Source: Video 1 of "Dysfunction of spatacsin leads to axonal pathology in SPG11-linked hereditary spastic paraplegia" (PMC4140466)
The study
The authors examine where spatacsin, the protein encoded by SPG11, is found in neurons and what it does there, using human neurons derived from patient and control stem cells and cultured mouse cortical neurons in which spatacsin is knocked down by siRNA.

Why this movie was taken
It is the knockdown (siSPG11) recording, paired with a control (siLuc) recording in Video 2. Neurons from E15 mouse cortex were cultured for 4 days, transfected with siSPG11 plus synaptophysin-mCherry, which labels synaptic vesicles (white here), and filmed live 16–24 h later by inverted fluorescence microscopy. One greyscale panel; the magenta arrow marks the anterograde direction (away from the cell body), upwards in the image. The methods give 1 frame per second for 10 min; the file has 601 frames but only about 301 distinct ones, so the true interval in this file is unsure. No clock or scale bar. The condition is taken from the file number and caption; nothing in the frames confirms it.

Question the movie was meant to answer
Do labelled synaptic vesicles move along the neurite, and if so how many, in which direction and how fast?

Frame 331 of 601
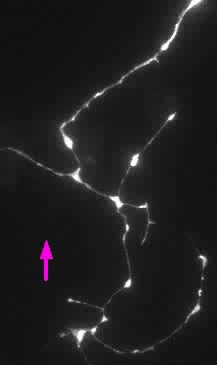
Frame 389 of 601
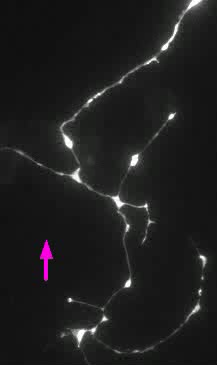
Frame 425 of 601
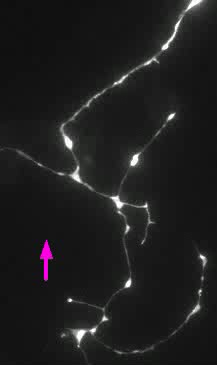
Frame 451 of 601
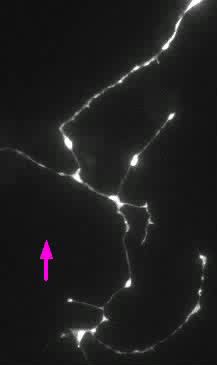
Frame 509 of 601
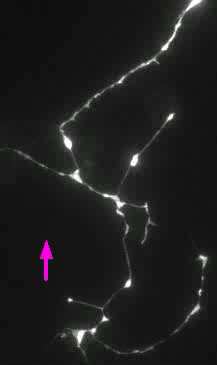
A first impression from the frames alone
Visible carrier supply from the cell-body side comes in episodes and is not seen again in the second half. Seen: discrete synaptophysin puncta lie in this segment early (about 1-138). They are largely absent in sampled frames around 151-225, return as several puncta around 241-326, and then the segment stays smooth from about 343 to 601. The varicosity feeding it stays bright throughout. The notes follow the cargo stalled ahead but do not say that visible resupply behind it stops for nearly half the file. Inference: the varicosity may gate release in bursts, or crowding ahead may hold back departures. Dim or fast carriers between sampled frames could be missed, and bleaching could hide small carriers.

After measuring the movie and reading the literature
Vesicle traffic stops upstream; movie labels look swapped
In one neurite, visible vesicle packets stop entering a thin stretch about halfway through the recording, after packets have also stopped arriving from further upstream, and the paper's own control kymograph shows the same recording, so figure and movie captions disagree about which neurite was the knockdown.

What is untested comes first: this is one neurite in one movie, and no cause can be established from it. The one causal test available, whether exits from the varicosity follow arrivals, was negative for most ways of counting (3 of 3, 3 of 4 or 3 of 5; p = 0.047, 0.26, 0.48 within the active window).

The observation itself holds. A kymograph using every decoded frame shows one bright synaptophysin carrier in the thin stretch until about frame 143, nothing until about 206, three to five entries from the varicosity by 291, and no discrete carrier crossing after about 317. Bleaching (5%) and drift are too small to explain it, and carriers still move in the upper neurite late on. Injected carriers far dimmer than most real ones were recovered in the quiet period, except very dim fast ones.

The proposed explanations, gating by the varicosity or crowding ahead, are not supported, though not excluded. One segment closer to the cell body, three carriers set off at frames 121, 223 and 247 and arrive by 271; none follow in the last 330 frames. Around 281-305 a further piece reaches out of the pool and withdraws. A gate at the varicosity cannot account for that upstream silence, and the last upstream departure precedes the large rises in load at the stall site. Against this reading, load was somewhat higher in the quiet periods (1.15-1.21 and 1.24-1.36) than during most exits (1.13-1.18), as crowding would predict, although the ranges overlap and arrivals themselves add load. The lower-left branch also goes quiet, so a wider lull in the lower field is possible. Sparse random traffic fits: three to five entries would all fall early by chance with probability 0.03-0.11. Stop-go movement with pauses is ordinary for these carriers (PMC3103415).

The paper already plots the event without discussing it. In Fig. 7B the forward-back-forward carrier, the hesitant cluster, the final arrival and the clean stretch afterwards are all visible, with matching positions and times.

That match exposes a labelling conflict. In 2 of 2 cases the video and its matching kymograph carry opposite labels: Video 1, captioned siSPG11, is plotted as siLuc, and Video 2, captioned siLuc, is plotted as siSPG11. The figure agrees with the reported effect, so swapped captions are the simpler inference, but the files cannot prove which is right. Nothing in this movie should be attributed to SPG11 knockdown until that is settled.

Overall: a real, ordinary pattern already plotted in the source, and a label conflict worth raising with the authors.

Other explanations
1. Varicosity gates release in bursts. For: it stays bright with no exits at 143-206 and after 291; one carrier hesitates at its exit; exits are not tied to arrivals beyond chance. Against: a gate here cannot explain why upstream carriers also stop, and varicosity signal does not build up (1.05 at 247, 0.96 at 317, 0.93 at 521; partly saturated, 8-17 of about 46 bright pixels). With no arrivals after 271 the gate is not really tested. About 15%.
2. Crowding ahead holds back departures. For, and against my reading: stall-site load was 1.15-1.21 during the exit-free gap at 145-201, 1.13-1.18 during most of the exits, and 1.24-1.36 after they stopped. Against: upstream departures stopped at 247, when load was only 1.18, before the large rises at about 285 and 317; the gap and exit loads overlap; the last entry (291) occurred at 1.30; and entries themselves raise the load. About 10%.
3. Bleaching, focus, drift. Against: 5% loss, flat baseline, late carriers elsewhere. About 1%.
4. Dim or fast carriers missed, or lost to compression (keyframe jump every 15 file frames; fast 15-grey-level carriers missed). Against: the published kymograph of the same recording is also clean there by eye. About 10%; carriers like the earlier ones are excluded.
5. Effect of SPG11 knockdown. Against: the figure shows this recording as the siLuc control. Not assessable from one neurite.

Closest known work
PMC4140466 (source, opened): same recording, plotted in Fig. 7B; timing not discussed.
PMC3103415, Bury & Sabo 2011 (nearest other paper; passages read): synaptic vesicle protein transport vesicles in young cultured neurons pause repeatedly at given sites and are not significantly more likely to pause where another such vesicle sits. Same: stop-go synaptic vesicle carriers. Differs: no measurement of supply through one varicosity over time.
PMC10657820, Parkes et al. 2023 (passages read): recycled vesicles are captured at or pass presynapses with given probabilities. Differs: recycled hippocampal vesicles.
PMC10527734 (review, passages read): cites capture versus dissociation work (Wu 2013, Maeder 2014), which I did not open.
PMC7578807 (search result only).
Left as new: nothing biological; only the order of stopping in one neurite and the conflict between figure labels and video captions.

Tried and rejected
Bleaching, drift and focus. Missed carriers, by injection. Late upstream transit at frame 323: not a transit. Arrival-exit relay: not supported by the pairing test. Crowding: load overlaps between quiet and active periods, with some pattern in its favour. Whole-cell shutdown: six other branches examined; the upper neurite, left branch and side branch stay active, but the lower-left branch goes quiet after about 380 and the right-hand neurite thins out, so reduced traffic in the lower part of the field as a whole is not excluded. Figure match by the right-hand route: does not fit Fig. 7B; the route from the lower pool does. For Video 2 the loop route fits better than the direct one.

